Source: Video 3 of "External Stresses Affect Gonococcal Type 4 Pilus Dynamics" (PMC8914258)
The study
The authors fluorescently label type 4 pili (T4P), thin surface filaments that can elongate and retract, on living Neisseria gonorrhoeae, and examine pilus production and movement under antibiotics and other external stresses.

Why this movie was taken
It is the example movie for ceftriaxone, an antibiotic that inhibits cell wall synthesis. Left panel ("control"): cells without the drug. Right panel ("cef"): cells given ceftriaxone at twofold MIC for 3 h (2 h before and 1 h during labelling). The supplementary legend calls the right panel azithromycin, apparently a copying error, as its heading and the frame label say ceftriaxone. The strain carries a cysteine in the major pilin PilE that binds Alexa Fluor 488 maleimide (shown white); pilin in the cell envelope is labelled too, so cell bodies are bright. Cells lie between glass and an agar pad; spinning disc confocal, 0.05 s per frame, playback 3x real speed, 150 frames (about 7.5 s). Scale bars 2 µm.

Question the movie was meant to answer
How do the pili of ceftriaxone-treated cells compare with those of control cells in number, length and movement?

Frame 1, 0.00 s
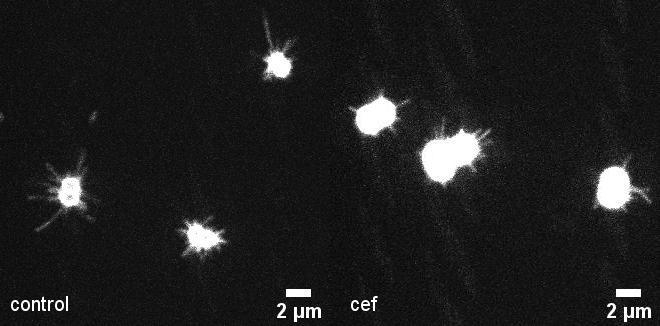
Neisseria gonorrhoeae builds type 4 pili by drawing PilE subunits from a pool in its inner membrane. In other work, the PilF ATPase drives polymerisation, the filament exits through the PilQ outer-membrane pore, and PilT powers retraction (PMC3691265, PMC7593972). This cycle lets cells pull on surfaces and on each other. Maleimide dye on PilE marks both filaments and the envelope pool, so the movie can test whether pili still extend and retract after ceftriaxone blocks peptidoglycan cross-linking by penicillin-binding proteins.

At the start, control cells are small diplococci, about 2.3–2.7 by 1.9 µm, with pili all around: one bears roughly ten, another has one pilus about 3 µm long among shorter ones, and the third has about ten short ones. Ceftriaxone-treated cells are comparably piliated, with about six on two of them and ten or more on the largest pair, mostly 1–1.5 µm, plus a forked-looking pair of about 2 µm. Three hours of drug has therefore not abolished assembly. Their bodies are larger, 3.5 by 2.6 µm for one pair and the single wide cell and 5 by 3.2 µm for the other, joined pair, as expected if the weakened wall swells. Pairing itself is normal for this diplococcus. The saturated envelope signal may exaggerate width and hide short pili, so counts are minimums.

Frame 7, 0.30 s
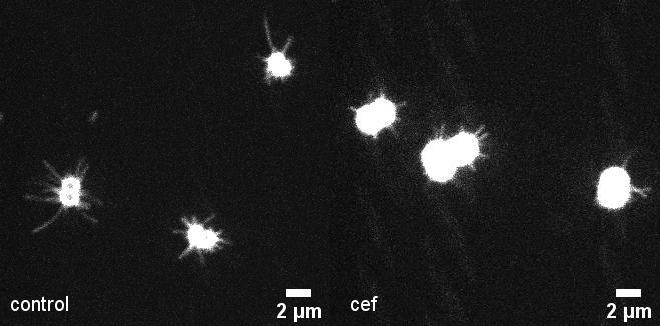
Pili are both growing and shortening in ceftriaxone-treated cells, so the drug has not frozen the T4P machine. The upper pilus on the single wide cell lengthens by about 0.5 µm, at 1–2 µm/s, and short filaments emerge along the upper side of the pair farthest from it; PilF is probably still adding PilE at these bases. Meanwhile that pair's side pilus and one branch of the forked-looking pair each lose about 0.4 µm, and a shoulder pilus on the joined pair draws back slightly. Shortening at more than 1 µm/s fits PilT-driven retraction, although tilting out of the thin focal plane could mimic it.

Control cells do the same. The heavily piliated cell lengthens two outward pili by 0.3–0.4 µm while one on its upper side loses about 0.5 µm, the lowest cell extends several by 0.2–0.3 µm, and the longest pilus on the uppermost holds at about 3 µm. Opposite changes on one cell suggest that each machine acts independently. The cell bodies stay put, but they lie under agar, so this does not show whether any pilus is anchored.

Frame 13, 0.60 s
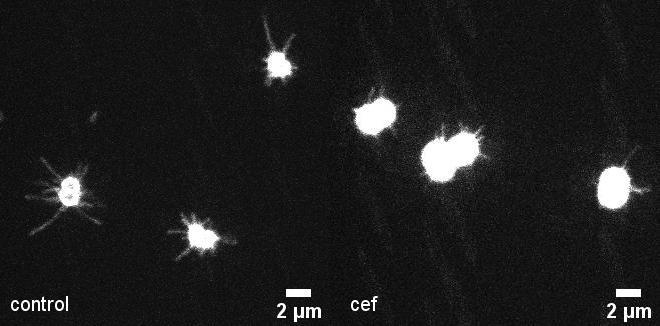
Ceftriaxone-treated cells keep extending some pili while withdrawing others. On the single wide cell, the upper pilus gains about another 0.3 µm, completing a rise from 1.6 to 2.4 µm in 0.6 s. That is roughly 1.3 µm/s overall, so PilF-driven assembly probably still has enough membrane PilE to draw on, although swinging into the focal plane could add to the apparent gain. The treated pair farthest from it withdraws its side pilus by about 0.5 µm towards the envelope signal, probably through PilT-driven retraction. Two filaments on its upper side meanwhile become longer and clearer. On the joined pair, a crown pilus lengthens as a shoulder one shortens, so opposite motor phases coexist on the same cells.

Control cells mainly extend: the lowest cell lengthens pili on opposite sides by 0.3–0.4 µm, and the uppermost and heavily piliated cells gain slightly less on several. The latter also withdraws an upper pilus by about 0.5 µm. No cell body visibly moves, so none of these retractions is evidently hauling its cell.

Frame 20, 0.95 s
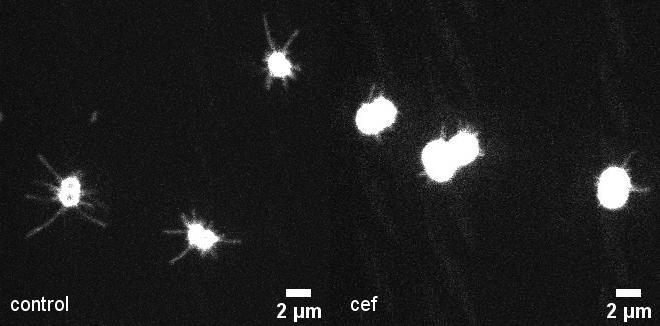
Ceftriaxone-treated cells withdraw several pili while others still lengthen. The upper pilus on the single wide cell reverses, losing about 0.4 µm at roughly 1 µm/s; PilT has probably replaced PilF at its base, although tilting out of focus could contribute. The forked-looking pair beside it resolves into one straight filament of unchanged reach, about 1.7 µm, so the fork was probably two neighbouring pili, one of which retracted or left the focal plane. On the joined pair, the side pilus shrinks to a stub and the outer shoulder pili shorten, while a crown pilus gains 0.2–0.3 µm and the junction pilus persists. The far pair loses its side pili, yet one on its upper side grows by about 0.3 µm.

Control cells extend several pili at about 1 µm/s: the lowest cell gains 0.3–0.5 µm on three, the uppermost about 0.4 µm on its second pilus, and the heavily piliated cell slightly less on three. That cell also loses filaments on other sides, so both phases run in both groups.

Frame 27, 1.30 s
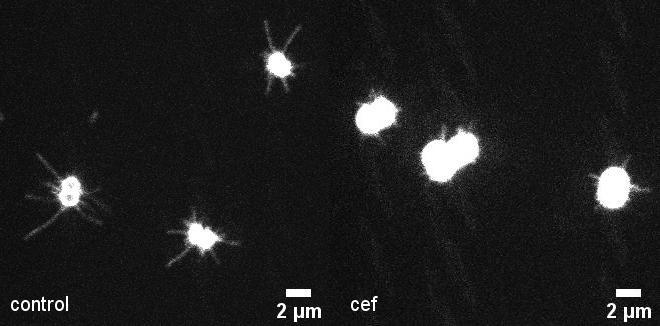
Control cells withdraw and extend pili side by side. On the uppermost cell, the original long pilus shortens by about 0.4 µm while its neighbour gains about 0.4 µm and two pili on the opposite side about 0.3 µm each. The lowest cell lengthens a young pilus by about 0.4 µm as another draws back by a similar amount, which fits PilF and PilT acting separately at each base.

Ceftriaxone-treated cells show the same mixture. The single wide cell's upper pilus loses another 0.4–0.5 µm, the far pair's upper pili shorten by a similar amount, and the joined pair's side stub disappears into the envelope signal. At the same time the wide cell assembles new pili on its opposite side: one on the upper flank lengthens gradually by about 0.3–0.4 µm, at close to 1 µm/s, and a fainter one starts below it. Gradual growth fits PilF-driven assembly better than a swing into focus. A filament on the far pair's underside also lengthens by about 0.3 µm, and the junction pilus persists.

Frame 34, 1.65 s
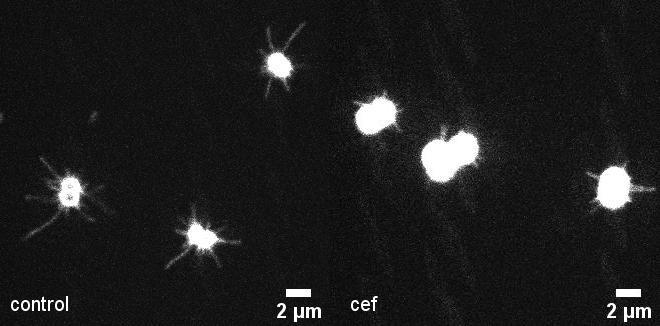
Ceftriaxone-treated cells now lengthen more pili than they shorten. On the single wide cell, the side pilus and the recently emerged one opposite each gain roughly 0.3–0.4 µm, and a fainter one on the lower flank about 0.5 µm, so PilF is probably still adding PilE there at 1 µm/s or slightly more. The upper pilus of the same cell continues back towards a stub. The far pair withdraws its upper filaments but lengthens short pili on other flanks by 0.2–0.4 µm, and the faint one on its underside now reaches furthest. On the joined pair, the shoulder pilus shrinks while the one near the junction persists.

Control cells show the same mixture. On the uppermost cell, one long pilus shortens and its neighbour lengthens, each by about 0.4–0.5 µm, continuing their earlier directions. The lowest cell withdraws a side pilus as another extends, and the heavily piliated cell shortens two while its longest holds. Opposite changes on unmoving cells again fit locally controlled motors, with ceftriaxone stopping neither phase.

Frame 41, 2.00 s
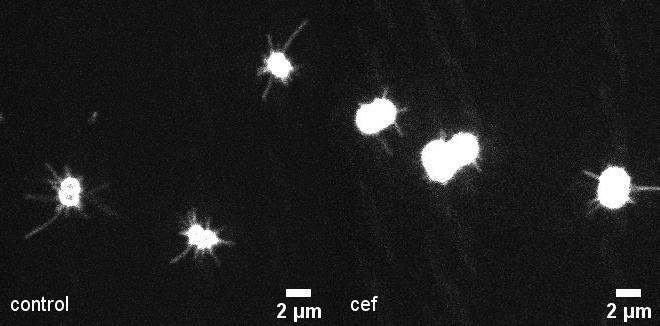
Ceftriaxone-treated cells are now mainly extending pili. On the far treated pair, three short pili on the upper and inner flanks each gain 0.3–0.4 µm, while one on the opposite shoulder shrinks. The single wide cell lengthens its two opposing pili, one of them to the edge of the view, and two fainter ones on its lower flank by about 0.3 µm. The joined pair's junction pilus, previously persistent, loses about 0.3 µm, while a lower-side pilus regrows slightly. A faint segment near the far pair has no visible base, but it continues the underside filament that had been lengthening since before 1.3 s, so it is probably an attached pilus whose base has left the focal plane and not a detached fragment.

Control cells are more often withdrawing: the lowest draws back two pili by about 0.5 µm each, near 1.5 µm/s, and the uppermost loses about 0.6 µm from one pilus while its longest gains slightly and a new side pilus starts. The difference between groups reverses from interval to interval, as expected when few machines switch independently. No cell body follows.

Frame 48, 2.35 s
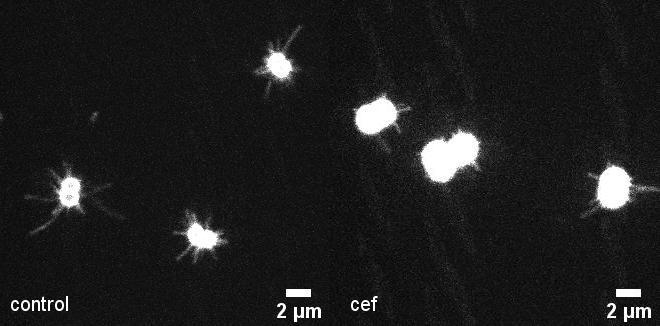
Control and ceftriaxone-treated cells both have pili in opposite phases, so the swing toward extension in treated cells did not last. On the far treated pair, the upper pilus draws back by about 0.5 µm to a stub, roughly 1.5 µm/s and probably PilT-driven, while the adjacent side pilus gains about 0.2–0.3 µm. The single wide cell withdraws its upper-flank pilus by about 0.4 µm as the faint one on its lower flank lengthens by about the same amount. The joined pair's junction pilus nearly vanishes into the envelope signal.

The faint segment near the far pair traces back toward that pair's envelope, as expected for an attached, partly out-of-focus pilus.

Among control cells, the uppermost steadily withdraws its longest pilus by about 0.6 µm. The heavily piliated cell shortens its longest by about 0.5 µm while a faint filament opposite extends, although tilt may contribute. Cell bodies stay put; with agar holding them down, this only shows that no retraction is strong enough, or anchored enough, to move one.

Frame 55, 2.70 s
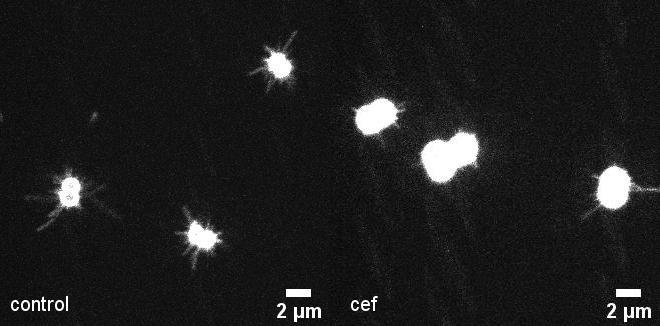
Ceftriaxone-treated cells are mainly withdrawing pili in this interval. On the far pair, three neighbouring filaments shorten together: the side pilus that had just lengthened loses about 0.3–0.4 µm, the one below it about the same, and the faint one underneath steps back by roughly 1 µm. That faint filament's tip moves progressively toward the envelope, as an attached, retracting pilus should. At 1–3 µm/s, PilT is probably the motor, although tilting could contribute. The joined pair's outer pilus and the single wide cell's upper-flank pilus also shorten, while that cell's lower-flank pilus holds at about 2 µm and its longest still runs out of view.

Control cells mix both phases. The uppermost and heavily piliated cells withdraw their longest pili by another 0.4–0.7 µm, while the uppermost extends one elsewhere. The lowest cell lengthens two pili as a third shortens. Extension is therefore clearer in controls here, but earlier intervals showed it in treated cells too.

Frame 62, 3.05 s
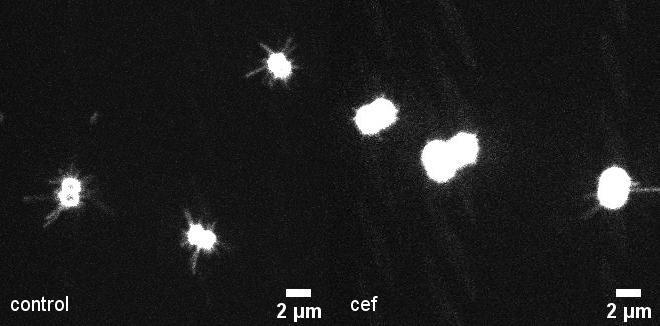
Ceftriaxone-treated cells keep withdrawing most pili, but not all. On the far pair, the neighbouring side filaments step back by about 0.4 µm to stubs, and the faint one beneath them is lost. The joined pair's outer pilus disappears into the envelope signal, leaving that pair nearly bare in this focal plane, and the single wide cell's upper-flank pilus shrinks similarly. PilT is probably reeling these in. The same wide cell, however, pushes out a short pilus on its outer flank and another next to its longest one, so assembly has not stopped. A second filament had seemed to lie along that longest pilus and shortened first; the new one separates from it at the base. The longest itself still runs out of view.

Control cells still mix phases: the uppermost withdraws one pilus by about 0.6 µm while extending two others by 0.4–0.5 µm, and the lowest lengthens its downward pilus as others shorten. The heavily piliated cell's longest pilus loses another 0.7 µm, about 2 µm/s, without pulling its cell.

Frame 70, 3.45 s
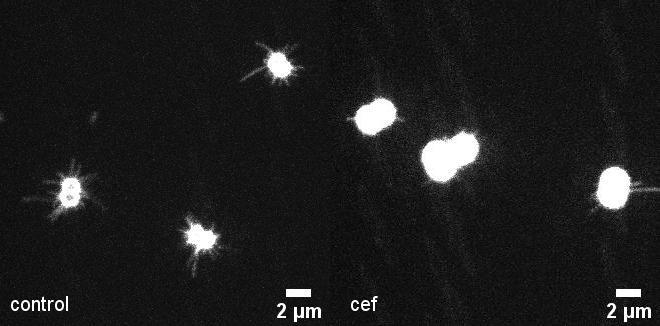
Ceftriaxone-treated cells extend new pili while taking back older ones. On the far pair, two pili emerge from opposite sides, one in each cell, and lengthen stepwise to about 0.5–0.6 µm over roughly the first 0.25 s before holding. At 1–2 µm/s this is probably PilF adding PilE, and the gradual growth makes a sudden swing into focus less likely. That pair's earlier bareness was therefore probably a pause among unsynchronised machines and not an assembly limit. The single wide cell withdraws its lower-flank pilus by about 0.6 µm, probably through PilT, while the short pilus beside its longest one lengthens to nearly 1 µm by about 3.25 s and then begins to shorten. The longest still runs out of view, and the joined pair stays nearly bare.

Control cells remain mixed. The uppermost extends its longest pilus by about 0.5 µm as one on its far shoulder shortens, and the heavily piliated cell loses about 0.7 µm from a long pilus while lengthening another above by 0.4 µm. No cell moves in response.

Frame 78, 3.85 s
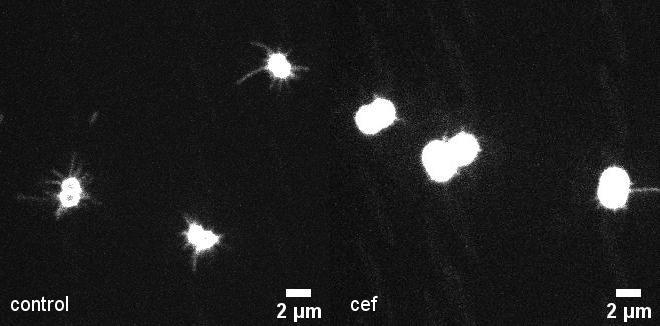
Ceftriaxone-treated cells show that a newly made pilus can be taken back within a fraction of a second. On the far pair, the outward-facing pilus that had just emerged shortens stepwise from about 0.6 µm until it is almost lost in the envelope signal, within roughly 0.25 s. At about 2 µm/s, PilT has probably displaced PilF at its base. The pilus on the opposite side barely changes, while a tiny stub appears on the upper edge, so the pair's machines are again out of step. The single wide cell withdraws its lower-flank pilus by another 0.5 µm and the short one beside its longest, which still runs out of view. The joined pair shows a short projection at its cell junction, too small to call growth confidently.

Control cells lean toward extension: the uppermost lengthens its longest and two side pili by 0.3–0.4 µm each, and the heavily piliated cell gains about 0.5 µm on two. The lowest withdraws its downward pilus by a similar amount. No cell is pulled along.

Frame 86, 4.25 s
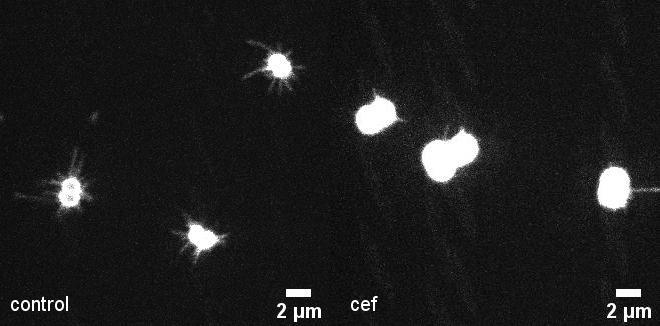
Ceftriaxone-treated cells are extending pili again, this time on the joined pair, which had been nearly bare. The short projection at its cell junction, earlier too small to call growth, lengthens gradually into a thin pilus of about 0.6 µm. A stub on the smaller cell's crown sharpens as well. On the far pair, the upper-edge stub gains about 0.3-0.4 µm while the inner side pilus stays nearly constant. Gradual gains of roughly 1 µm/s suggest PilF-driven assembly, although tilting into focus could add to them. A machine that looked inactive for over half a second was therefore probably paused or out of focus, not disabled by the drug.

Control cells mix both phases. The lowest withdraws its downward pilus by about 0.6 µm while extending one on each flank by a similar amount. The uppermost shortens its longest and its opposite side pilus by about 0.5 µm as others lengthen. The heavily piliated cell extends its upper pilus but loses one below. All cell bodies stay put.

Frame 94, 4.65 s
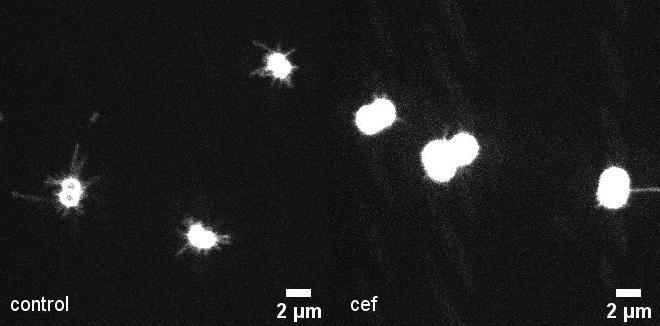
Ceftriaxone-treated cells swing back towards withdrawal, so the newly extended pili are short-lived here too. On the joined pair, the stub on the smaller cell's crown shrinks progressively into the envelope signal, while the junction pilus keeps most of its 0.6 µm. The far pair's upper-edge pilus loses about 0.3-0.4 µm, roughly what it had just gained, as a tiny stub emerges beside it. PilT has probably taken over at these bases, although such short changes at about 1 µm/s could include some tilting. The inner side pilus barely changes, and the single wide cell's longest still runs out of view.

Among control cells, the uppermost draws back its longest and inner side pili by about 0.5 µm each, as a short one extends on its far shoulder. The lowest loses its downward pilus but lengthens a side one slightly, and the heavily piliated cell gains 0.2-0.4 µm on its two longest. Both groups therefore still run the full cycle, with no cell pulled along.

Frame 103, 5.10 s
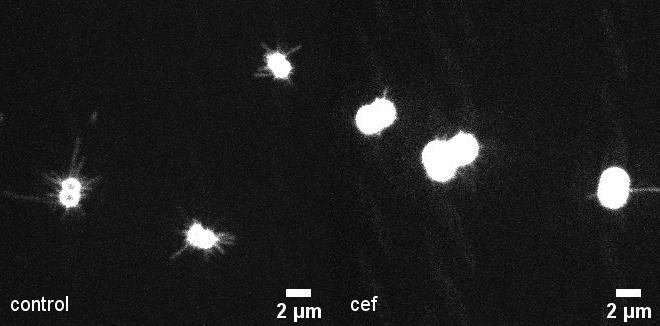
Ceftriaxone-treated cells again run both halves of the pilus cycle. On the far pair, one of the upper-edge stubs lengthens gradually to about 0.6–0.7 µm, at roughly 1 µm/s, probably as PilF adds PilE at its base, while the stub beside it fades. The same pair's inner side pilus, which had changed little for over a second, is drawn into the envelope signal within about 0.25 s. The joined pair withdraws its junction pilus more slowly, by about 0.7 µm across the whole interval. A pilus that has held steady can thus still be withdrawn, probably once PilT engages, although tilt could hide such short filaments. The single wide cell shows a faint short pilus opposite its longest, which emerges gradually from about 4.9 s, probably by growth.

Control cells do the same on more pili. The heavily piliated cell extends its longest and its upper pilus by about 0.4 µm each, and the lowest gains about 0.5 µm on one. The uppermost lengthens one by about 0.5 µm as its neighbour shortens by slightly more. No cell body follows.

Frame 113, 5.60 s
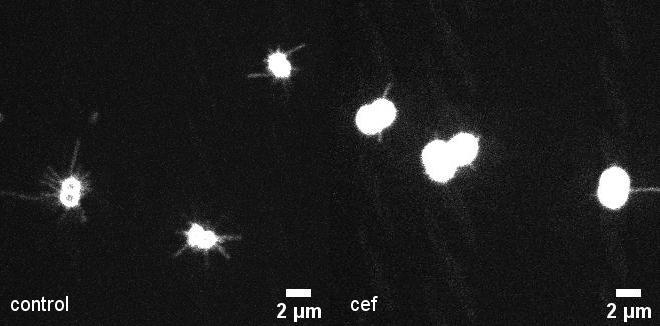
Ceftriaxone-treated cells rebuild pili while withdrawing others. On the far pair, the upper pilus that had begun growing gains about another 0.4 µm by roughly 5.45 s and then holds, so it grows at about 1 µm/s before pausing. On the pair's opposite side, a short pilus emerges and creeps out to about 0.5 µm. PilF is probably adding PilE at both bases, although tilting into focus could add to the second, fainter one. The single wide cell's faint short pilus shrinks almost completely, through retraction or movement out of focus. The joined pair shows only tiny stubs and a faint filament that comes and goes near its junction, too weak to call growth.

Control cells also mix phases, but on more visible pili. The lowest lengthens two by about 0.5–0.6 µm as one opposite shortens by about 0.3 µm. The uppermost extends a side pilus by about 0.6 µm while another disappears. All cells remain in place.

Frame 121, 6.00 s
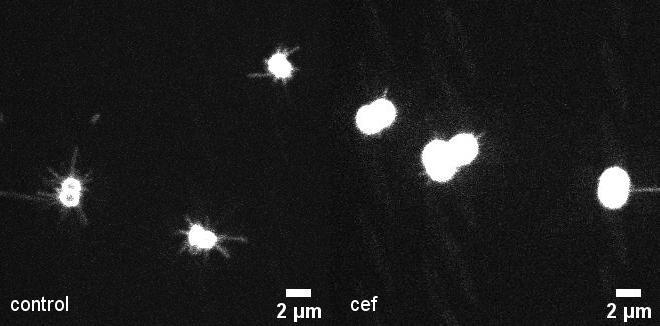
Ceftriaxone-treated cells withdraw pili on one pair while building them on another. On the far pair, the upper pilus, which had paused at full length, shortens stepwise by about 0.5 µm over 0.4 s, and the short one on the opposite side withdraws until it is almost lost in the envelope signal. At 1–1.5 µm/s, PilT has probably replaced PilF at both bases; the tips move progressively inward, which makes tilting a weaker explanation. The joined pair meanwhile lengthens a pilus on the smaller cell's shoulder by about 0.3 µm, and two short ones emerge from the outer flank of its larger cell, probably through PilF. The single wide cell's longest pilus still runs out of view.

Control cells lean toward withdrawal. The heavily piliated cell's upper pilus and one on the uppermost cell each lose about 0.5–0.6 µm. The lowest cell shortens one by a similar amount while extending another on the opposite side by about 0.4 µm. No cell body follows, so these retractions show no sign of pulling on an anchor.

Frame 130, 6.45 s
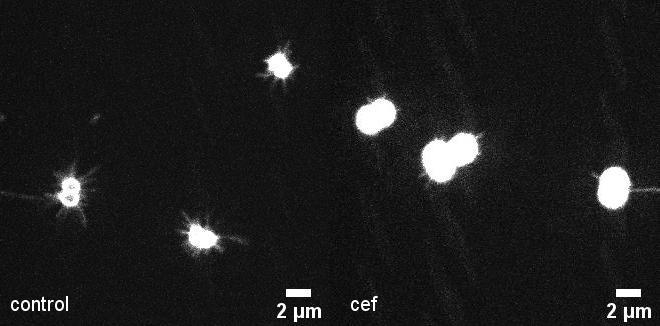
Ceftriaxone-treated cells carry on a retraction already under way while starting a new pilus elsewhere. The far pair's upper pilus continues inward, its tip stepping back over about 0.4 s until only a stub remains, so this machine has probably stayed in PilT-driven retraction since the last interval. On the single wide cell, a short pilus emerges opposite the longest one, reaching about 0.5 µm from roughly 6.3 s; PilF is probably assembling it, although its faintness allows some movement into focus. The joined pair's shoulder stub barely changes.

Control cells run both phases over longer distances. The heavily piliated cell's upper pilus loses about 1.2 µm, at 2–3 µm/s, as one beside it gains about 0.6 µm. The uppermost steadily withdraws its side pilus by about 0.7 µm, and the lowest loses a similar length from its downward pilus while extending another by about 0.5 µm on the opposite flank. No cell is pulled along.

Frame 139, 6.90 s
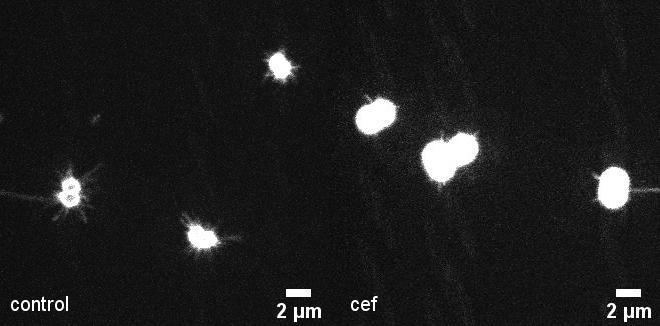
Ceftriaxone-treated cells build a pilus at a second site on a cell pair that has just withdrawn one. On the far pair, the stub in the groove between the two cells lengthens gradually to about 0.6 µm by roughly 6.75 s and then holds, growing at just under 1 µm/s. The groove stub was already visible beside the last remnant of the upper pilus and lies more than 1 µm from it, so this is a separate machine, probably with PilF engaged. After three hours of drug, membrane PilE therefore still supports fresh assembly. The joined pair shortens its shoulder stub, loses the short pili on its larger cell's flank, and starts a stub at that cell's far pole and another near its junction, while the single wide cell's short pilus changes little overall.

Control cells lean toward withdrawal. The uppermost draws in its upper and side pili by about 0.5 µm each, leaving a fringe of short ones. The lowest cell's longest pilus straightens from a bent shape, then shortens by about 0.6 µm, as another on its upper side nearly disappears. The heavily piliated cell extends one below by about 0.4 µm. A bent pilus cannot be under much tension, so that one was probably not pulling.

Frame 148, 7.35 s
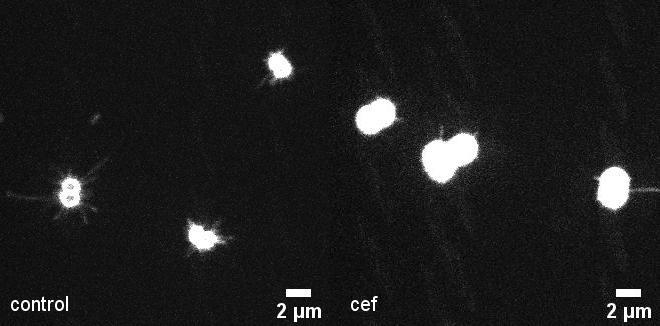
Ceftriaxone-treated cells finish the movie still cycling pili. The far pair draws its groove pilus back to a stub within about 0.3 s, probably through PilT, then pushes a short new one out from the opposite flank. On the joined pair, the small junction stub already present lengthens to roughly 0.8 µm, at about 1 µm/s, probably PilF-driven, as its lower stub disappears. Tilting could contribute, but assembly clearly persists after three hours of drug.

Control cells do the same over longer filaments. The heavily piliated cell extends a lower pilus by about 0.5 µm while its longest, which had reached the edge of view, withdraws by at least 0.5 µm. The uppermost lengthens a lower pilus as a side one shortens, and the lowest withdraws its longest by about 0.6 µm. Cell bodies remain still. Treated cells now show clearly fewer and mostly shorter pili than at the start, moving at similar speeds to controls, though their bright envelopes may hide some.

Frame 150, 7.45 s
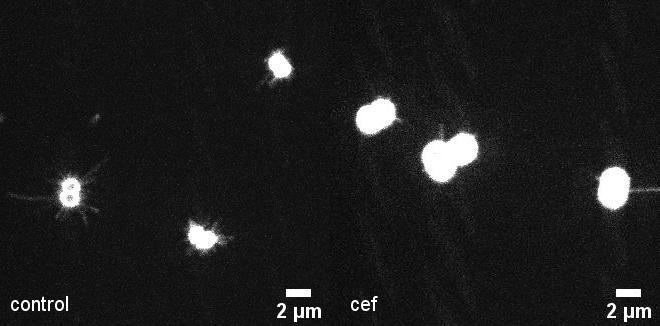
Neither population changes much in this last 0.1 s, which is expected, because a pilus working at 1–2 µm/s gains or loses only 0.1–0.2 µm in that time. The clearest movement is on the heavily piliated control cell, whose longest pilus draws its tip in by roughly 0.2–0.3 µm. That continues the previous retraction at a similar speed, so PilT is probably still engaged at its base.

On ceftriaxone-treated cells, the joined pair's new junction pilus holds at about 0.8 µm, so assembly there has probably paused, and the far pair keeps its short side pilus. The single wide cell's small pilus and the stub on the joined pair's smaller cell look fainter, but too slightly to call withdrawal. That wide cell's longest pilus still runs out of view, so ceftriaxone has not prevented long filaments from being present, even though most visible ones are short. With three cells or pairs per condition, the movie cannot settle pilus number or length.

